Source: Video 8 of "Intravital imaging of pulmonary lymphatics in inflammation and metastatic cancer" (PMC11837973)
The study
The authors use a small suction-stabilised window to film collecting lymphatics around pulmonary veins in the lungs of living, anaesthetised, ventilated mice, and study lymph flow and leukocyte traffic in inflammation and metastatic cancer.

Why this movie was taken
It tests an antibody against the chemokine receptor Ccr7. Rosa26 mTmG mice received LPS into the lungs by oropharyngeal aspiration to cause acute inflammation, together with either isotype-matched control antibody or function-blocking anti-Ccr7 (50 µg per mouse). Red shows cell membranes; all cells carry the membrane reporter. The views are single-plane 2D scans. Clips are labelled by treatment: "LPS + isotype control" at the start and "LPS + anti-Ccr7" at the end. A white oval in the anti-Ccr7 clip marks a region within a lymphatic. Scale bar 50 µm. The printed clock reads 0:00:43 in the first frame and 0:02:01 in the last; the clips probably have separate clocks, so this may not be one continuous recording. Imaging was probably about 24 h after LPS, but this is not stated for this movie.

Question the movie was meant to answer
Does giving anti-Ccr7 antibody with LPS change the presence, movement or appearance of leukocytes in lung lymphatics, compared with control antibody?

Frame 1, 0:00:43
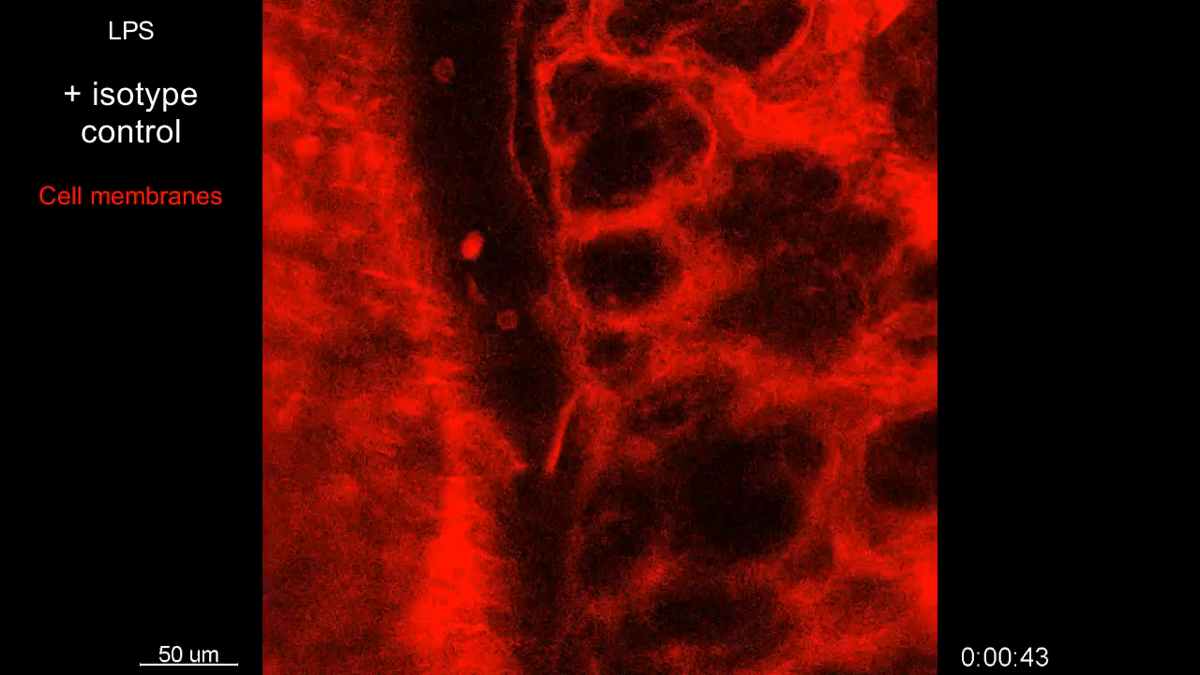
The lung drains fluid and migrating immune cells through collecting lymphatics beside its veins, and here one such vessel runs as a dark, fluid-filled lumen about 50 µm wide. Thin-walled alveoli, their airspaces unlabelled, border one side; the dense, faintly striated tissue on the other is probably the pulmonary vein wall. Two membrane-labelled flaps converge downstream into a funnel with a narrow gap, which fits a bicuspid valve. Such valves open to forward flow and close against backflow; in the lung, breathing is thought to help drive lymph.

LPS triggers inflammation, and leukocytes enter lymphatics to travel to draining nodes. In other tissues, dendritic cells and some T cells use Ccr7 to follow Ccl21 from lymphatic endothelium. The experiment asks whether blocking Ccr7 alters this traffic; this clip is the isotype control, with Ccr7 left functional.

At this moment the vessel carries only a few separate cells upstream of the valve: two roughly 10 µm, dimly rimmed round cells and a brighter, slightly elongated one. They are probably leukocytes, since they lie free in the lumen, but the membrane reporter cannot identify their type. The leaflet tips look apart, suggesting an open valve, although a single optical plane could miss contact elsewhere. Flow cannot be judged from one frame.

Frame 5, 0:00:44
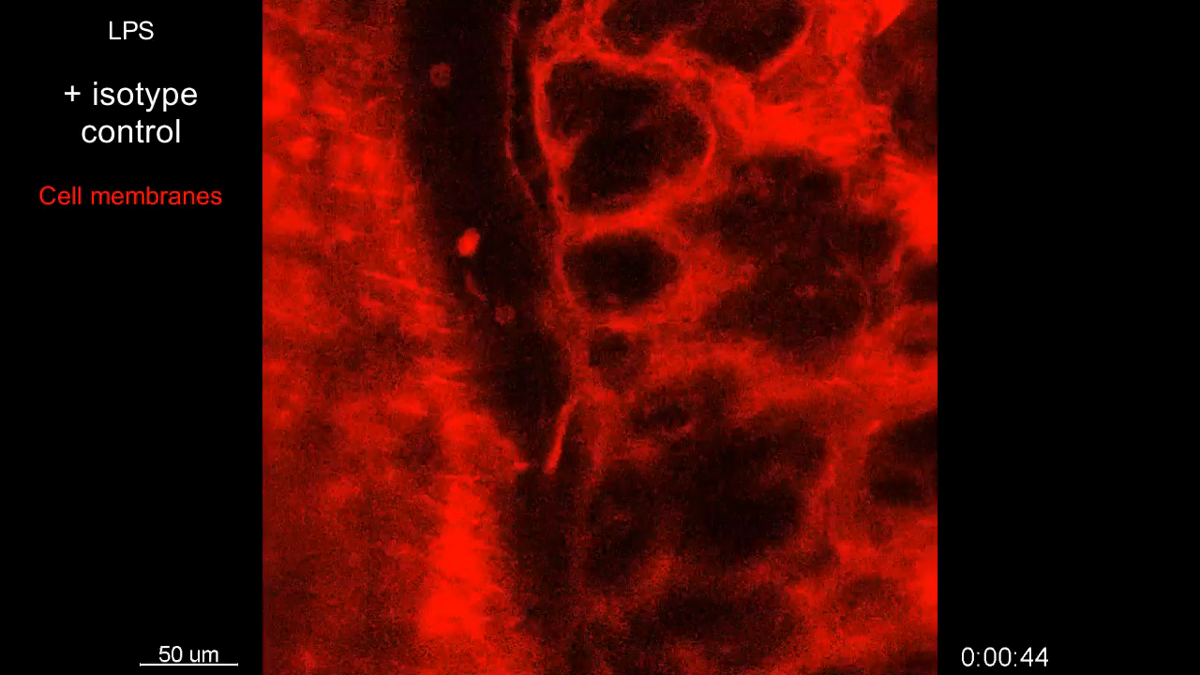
Lymph makes no net transport through the valve in this first step, which lasts only about 0.2 s. All three luminal cells keep their spacing to within a few micrometres. The farthest upstream cell shifts about 2–3 µm toward the valve while the other two shift slightly away from it, and a stream carrying them together would not produce these opposed movements. The vessel wall and alveolar septa move by similar small amounts and some alveolar outlines change, so ventilation or heartbeat is probably deforming the lung and nudging the cells with it.

The leaflet tips stay apart in this plane, so the valve looks open yet passes no cells. So short a step can catch a quiet part of a breath just as easily as a real pause in lymph flow. None of the cells visibly crawls or changes shape, though leukocyte crawling, typically micrometres per minute, would be far too slow to detect here. So far this control shows sparse cells that hardly move, which says nothing yet about Ccr7.

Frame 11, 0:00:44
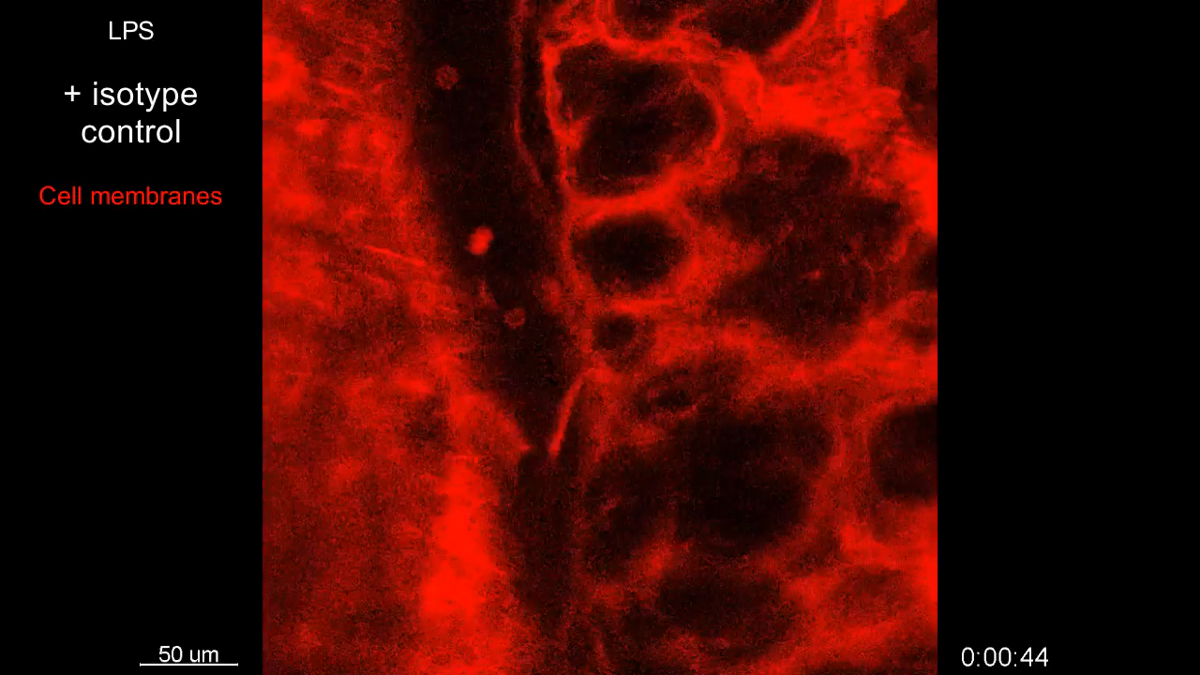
Lymph in this segment sloshes back and forth with little net transport. Within about 0.4 s, the brighter cell, the dim cell nearest the valve and a thin curved fragment between them shift together toward the leaflets, then return close to where they began. The valve and alveoli move the opposite way by about 15 µm and recover only half of it, so the bright cell's excursion relative to the leaflets reaches roughly 40 µm, and it ends about 5–8 µm nearer to them. That is far too fast for crawling, so fluid must be carrying the cells.

Airspaces widen and sharpen during the excursion, so a ventilator breath is probably deforming the vessel and displacing its lymph. The farthest upstream cell vanishes and reappears, most likely by leaving the optical plane.

No cell crosses the valve, and the leaflet gap hardly changes even as the cells return, suggesting a reversal too gentle to close it, although contact outside this plane cannot be excluded.

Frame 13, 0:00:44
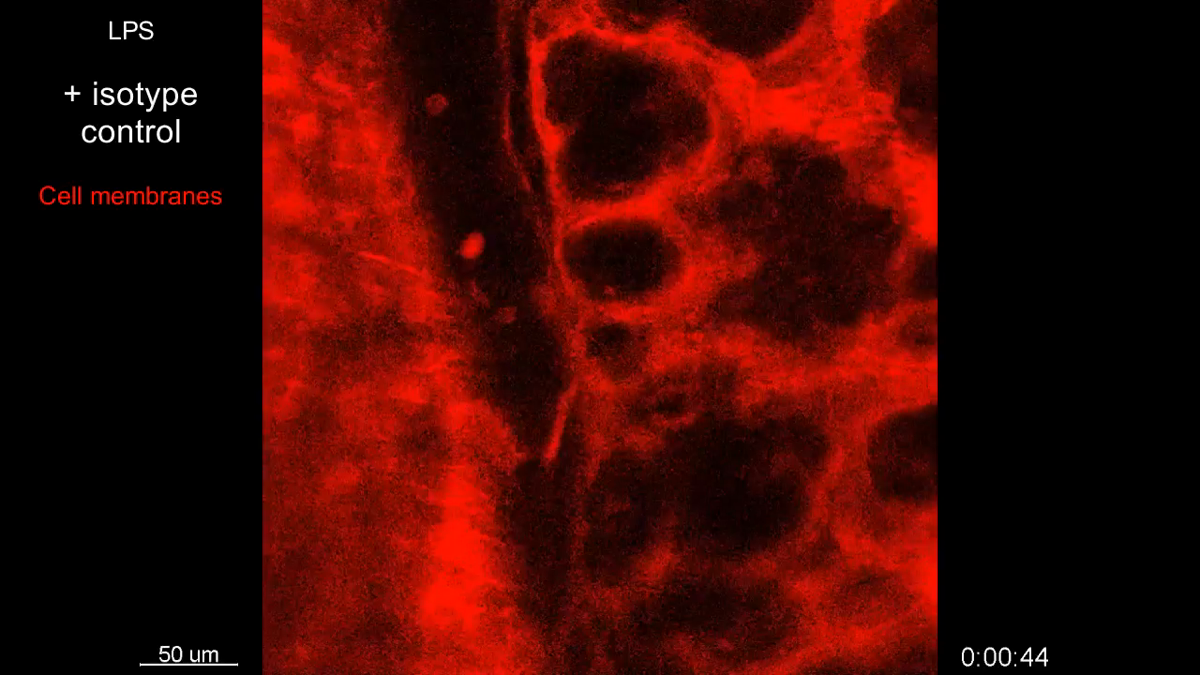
Lymph does not carry the cells together here: in one step of about 0.2 s the farthest upstream cell advances about 14 µm toward the valve, while the bright cell creeps forward only 2–3 µm and the dim cell nearest the leaflets slips back slightly. Crawling cannot explain such a jump, so fluid or tissue motion must be moving the upstream cell, closing its gap to the bright cell from roughly 86 to 75 µm. The lumen does not visibly widen between them to absorb extra inflow, so the cells probably ride at different depths or catch different moments of a cycling flow, since each image is scanned over a sizeable part of a breath.

The wall, the alveoli and the cells also shift sideways together by about 3–5 µm, which fits lung movement. The dim cell loses its rim, probably by tilting or leaving the plane.

The leaflets keep a similar gap and no cell passes, so this control vessel still shows no net cell export.

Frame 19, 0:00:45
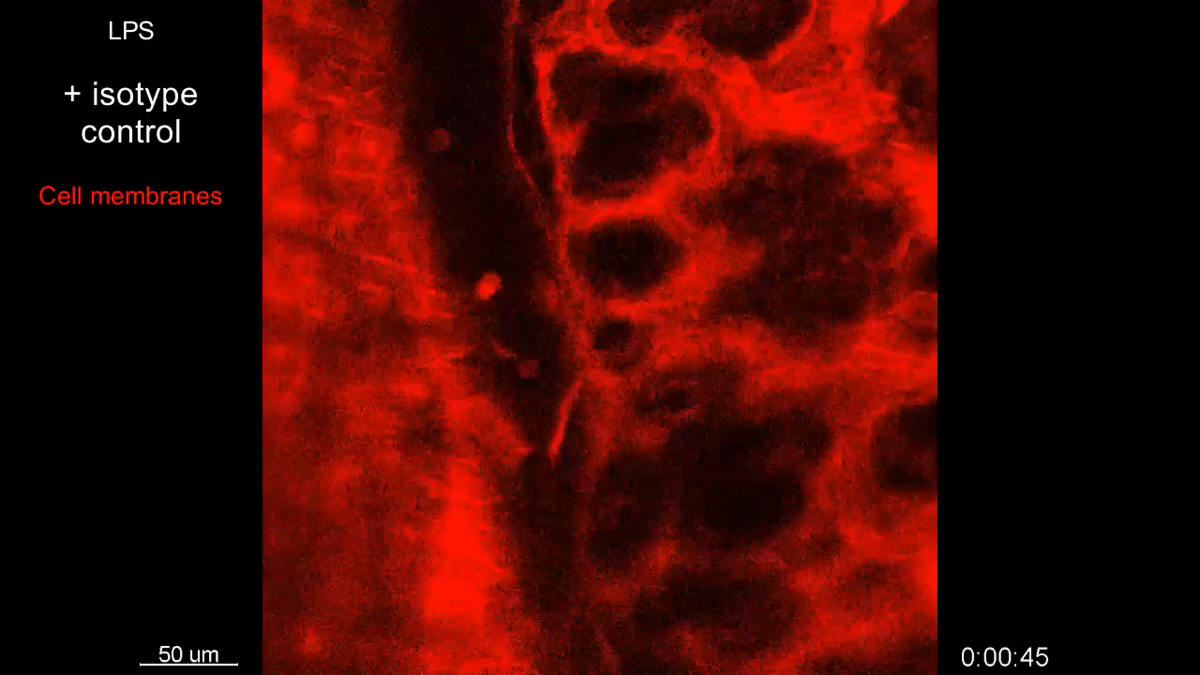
Another surge, probably breath-driven, carries the luminal cells toward the valve, and this time they have not gone all the way back. The bright cell rushes about 50 µm closer to the leaflets, then retreats by roughly 30 µm, leaving it about 20 µm ahead. The upstream cell ends a similar distance ahead, while the dim cell and the curved fragment beside it gain about 30 µm. This shared displacement within a second points to moving lymph rather than crawling.

At the peak, the airspaces enlarge, the wall shifts and both leaflets come sharply into the plane with a clear gap; the tissue then partly recovers. The cells may therefore still be caught mid-return, so the gain is not yet proof of net transport, though it weakens my reading of pure sloshing.

The leading cell perhaps moves farther because lymph speeds up where the lumen narrows toward the valve, or because it rides nearer midstream. The leaflets still look open during the retreat, and no cell is seen crossing.

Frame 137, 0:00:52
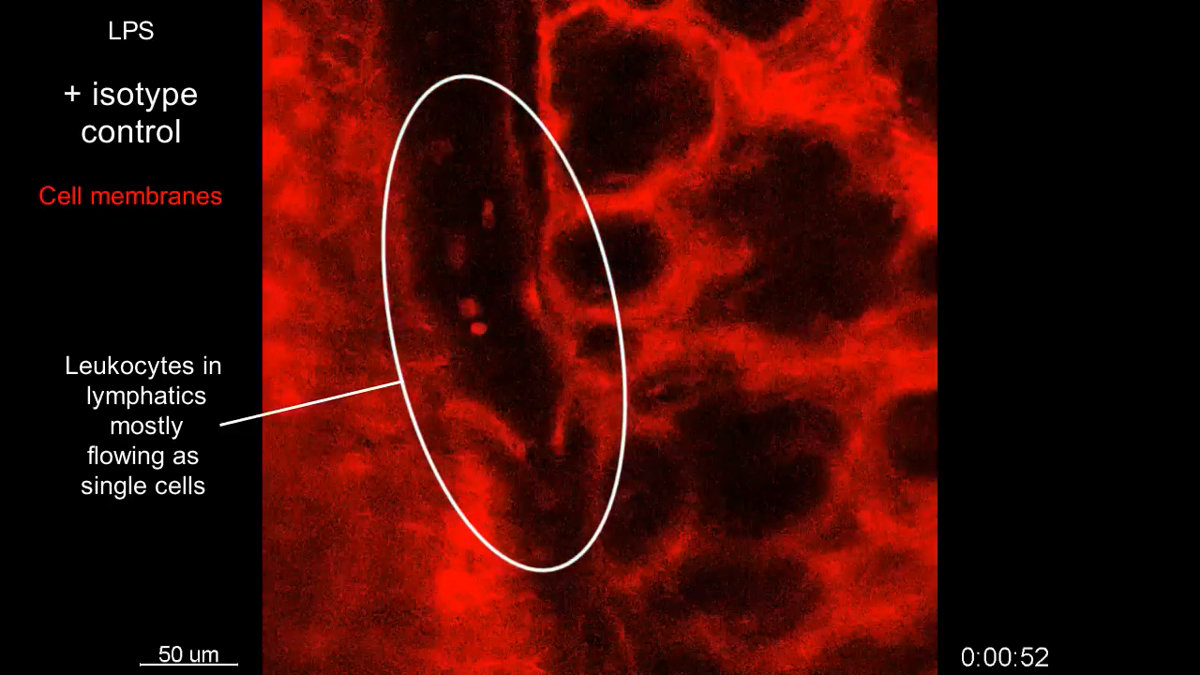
Lymph in this control vessel is now exporting leukocytes through the valve, in steps rather than as a steady stream. Its returns no longer cancel its advances: the leading cell of the present group ends roughly 10–25 µm further on after each breath-like surge.

The bright cell seen first reaches the leaflet gap, is drawn back upstream and enters the gap again at about 0:00:48. At 0:00:49 it passes: within one 0.2 s step it goes from nearly 20 µm upstream of the tips to about 24 µm beyond them, then continues downstream. At 0:00:51 a dim round cell that was about 40 µm upstream vanishes as a similar profile appears 35 µm beyond; that profile falls back to the gap but no further before moving on. Leaflets that stay apart in this plane let a cell be pulled back before it crosses, yet each cell that clears them is kept, so the valve may still bias transport forward.

A new group now rides upstream. The authors label these leukocytes as mostly flowing singly. Even the close pair fits this, as its spacing varies from about 20 to 12 µm, arguing against firm attachment. This gives the baseline for comparison with Ccr7 blockade.

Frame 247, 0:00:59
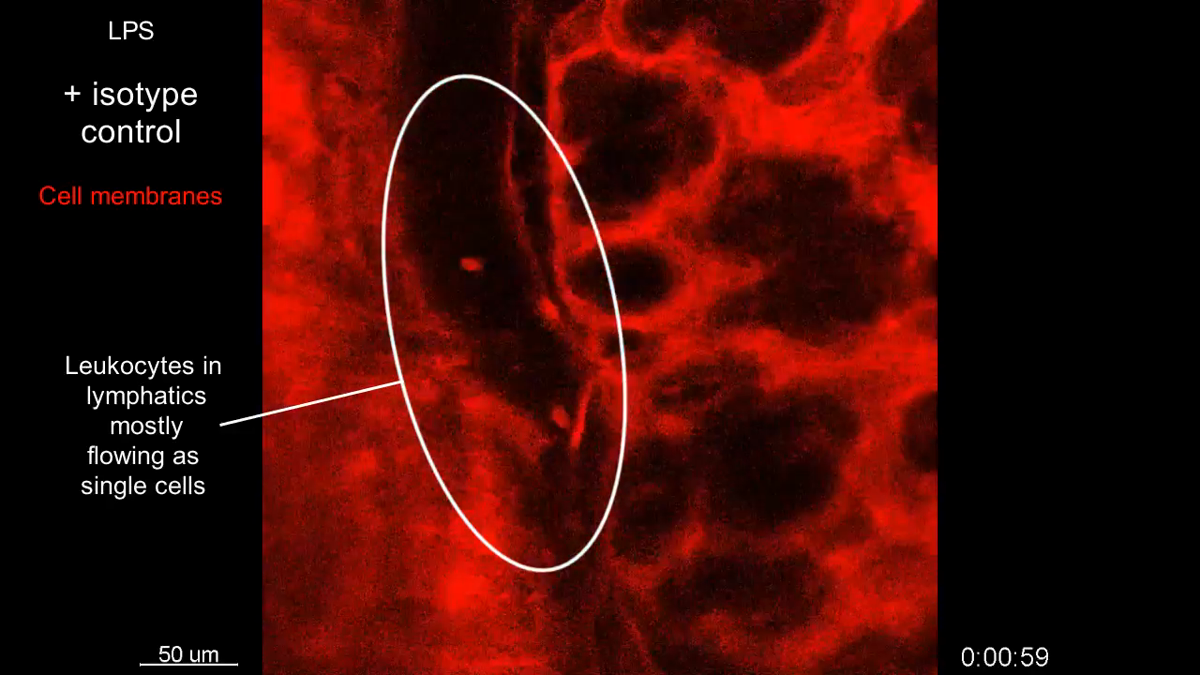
Lymph has carried the previous group of leukocytes away and left a sparser one. The close pair reached the leaflets at about 0:00:56; at 0:00:57 two small profiles lie in the gap, and a bright cell then appears about 50 µm beyond the tips. At least one of the pair has therefore probably crossed, although dimming at the gap makes exact identity uncertain. One free cell now trails far behind another lying between the leaflet tips.

Flow still ratchets: the trailing cell surges about 75 µm, falls back by more than half, and finishes the cycle further forward than it began. The cell at the gap suggests that the valve is open wide enough for single leukocytes.

A bright profile on the alveolar-side wall behaves differently, moving with the wall while free cells sweep past. It could be an adherent leukocyte, but a similar wall thickening was already there at 0:00:52, so it may be part of the wall. The free cells remain separate, supporting the single-cell baseline.

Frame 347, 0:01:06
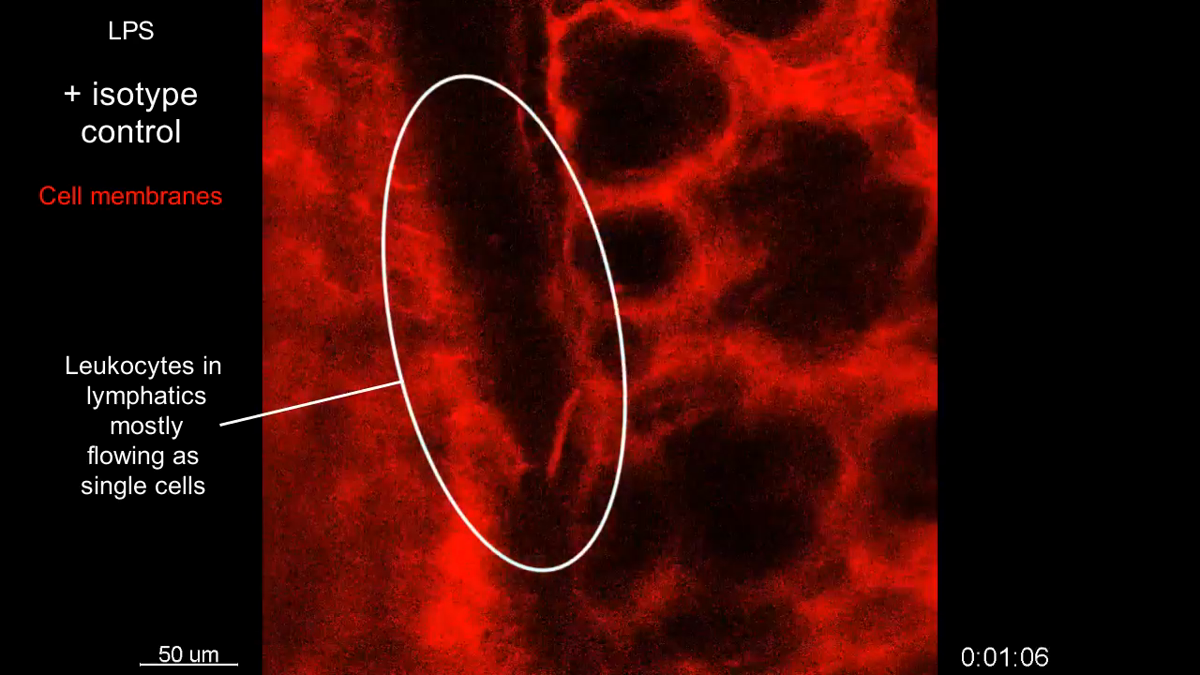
Lymph has now cleared nearly all the visible leukocytes from upstream of the valve, leaving only one faint cell, probably grazed by the optical plane. The cell that lay between the leaflet tips at 0:00:59 is replaced within one 0.2 s step by a profile about 35 µm beyond them, and cells then pass on downstream. The cell that trailed it ratchets forward, reaches the tips at 0:01:04 and gives way to profiles just past them. By 0:01:05, as the leaflets shift back upstream, at least one of these moves the other way, ending roughly 30–40 µm beyond the gap. Single leukocytes are therefore leaving one after another through the open valve.

The faint upstream cell gains only about 5–10 µm over one breathing-like cycle, which fits ratcheting flow, now perhaps slower. Leaflets remain apart during the cycle, so any backflow still seems too gentle to shut them.

The bright profile on the alveolar-side wall has a dim counterpart at a matching phase, which favours wall tissue or an adherent cell over a drifting leukocyte. Cell supply in this control is sparse and intermittent, so a nearly empty lumen alone would not show a Ccr7 effect.

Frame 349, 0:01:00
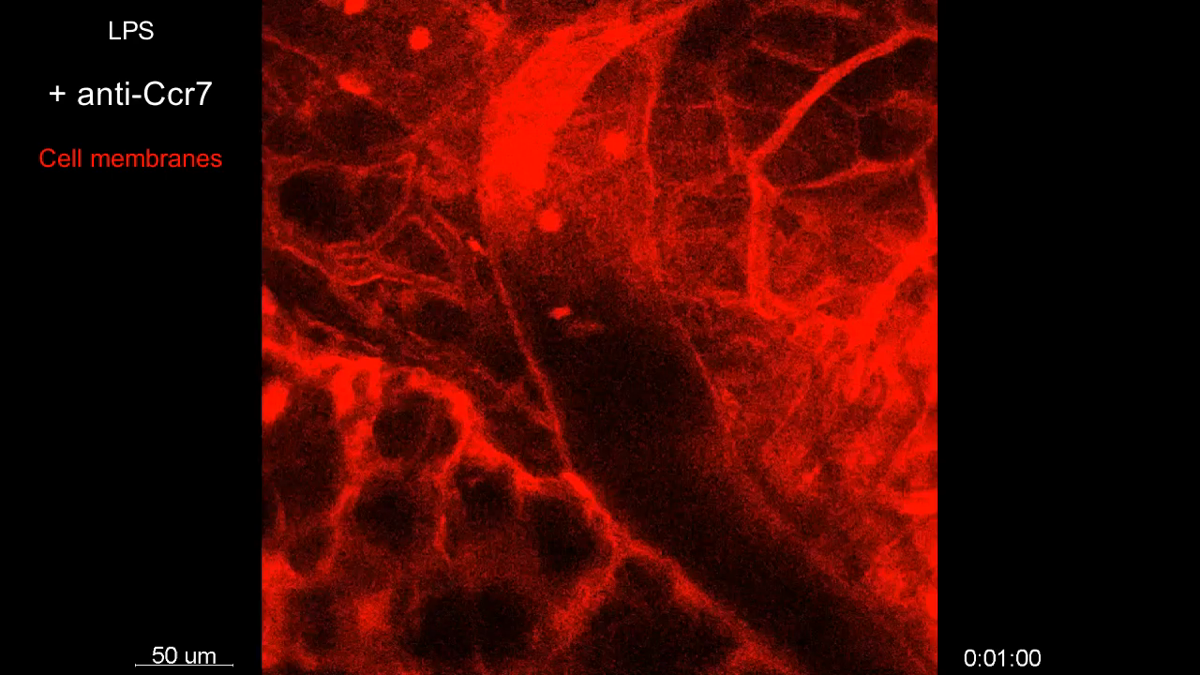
The experiment now turns to a lung given LPS plus Ccr7-blocking antibody. This is a different field with its own clock, so its contrast with the control is not a change over time. The dark channel between two thin walls is probably a collecting lymphatic, roughly 75 µm across and wider than the control vessel, with alveoli along one side. No valve leaflets are clear in this plane.

Two small elongated profiles lie about 15 µm apart in the lumen and are probably leukocytes, so blockade has not emptied the vessel completely. Their shapes could reflect crawling or scan distortion during flow. Nearby bright round cells, about 10 µm wide, may sit in the lumen, its wall or overlying tissue. The large bright mass where the lumen fades could be tissue cut by the plane or packed cells; motion should help separate these.

Ccr7 blockade would be expected to reduce entry of Ccr7-guided cells, sparing leukocytes using other cues or already inside. One frame, set against the control's intermittent supply, cannot show an effect.

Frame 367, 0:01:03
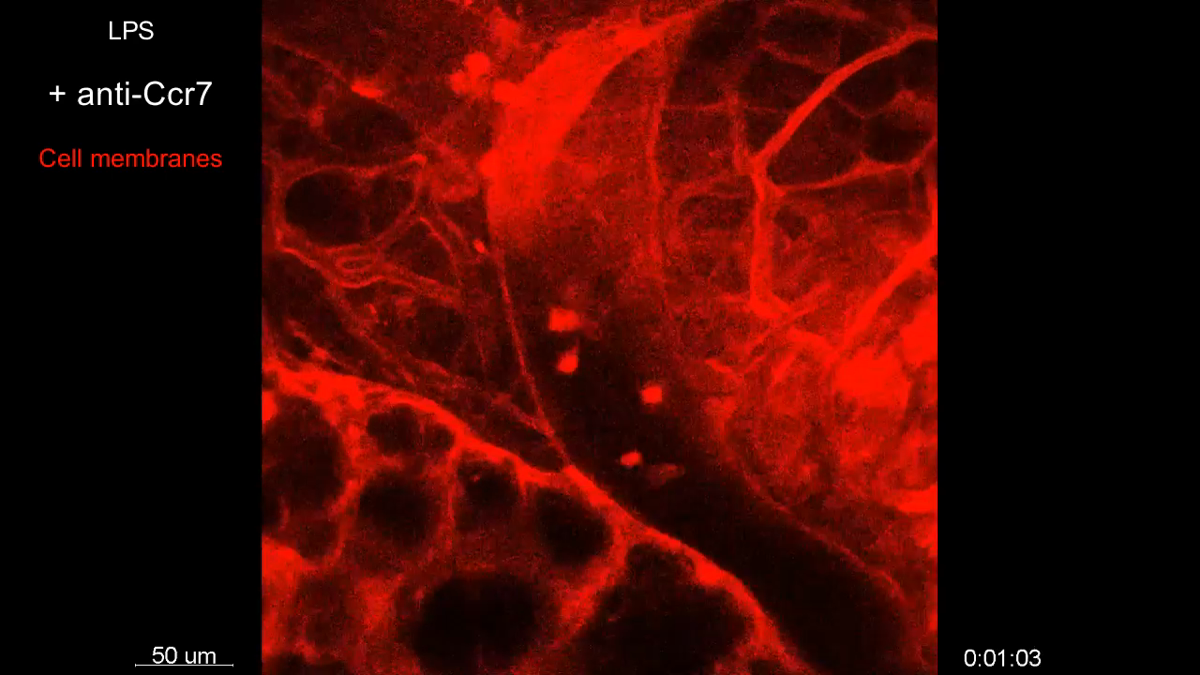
Lymph is carrying leukocytes briskly along this anti-Ccr7 vessel. Over about three seconds, the small bright cell and its faint companion advance roughly 80 µm, far too fast for crawling. Their steps alternate between large and small, with almost none at 0:01:01 while the alveoli and wall shift, so breathing probably modulates the flow. Successive images are about half a second apart here, close to a whole breath, against 0.2 s in the control. Cells could therefore swing back within each breath unseen, and the steps mainly show the net gain.

Two of the bright round cells I could not place are now clearly luminal. One, starting behind, travels about 130 µm and overtakes another nearer the wall that gains about 70 µm, as expected if flow is fastest midstream. A further cell emerges behind the slower one, while the large bright mass stays put, so it is probably tissue rather than packed cells.

The pair keeps its roughly 15 µm spacing, which could reflect loose attachment or a shared streamline; quick switches between round and flattened outlines suggest scan distortion, not crawling.

Ccr7 blockade therefore leaves free cells in transit, as expected if it affects entry rather than passive transport. Faster net flow than in the control may simply reflect a different vessel.

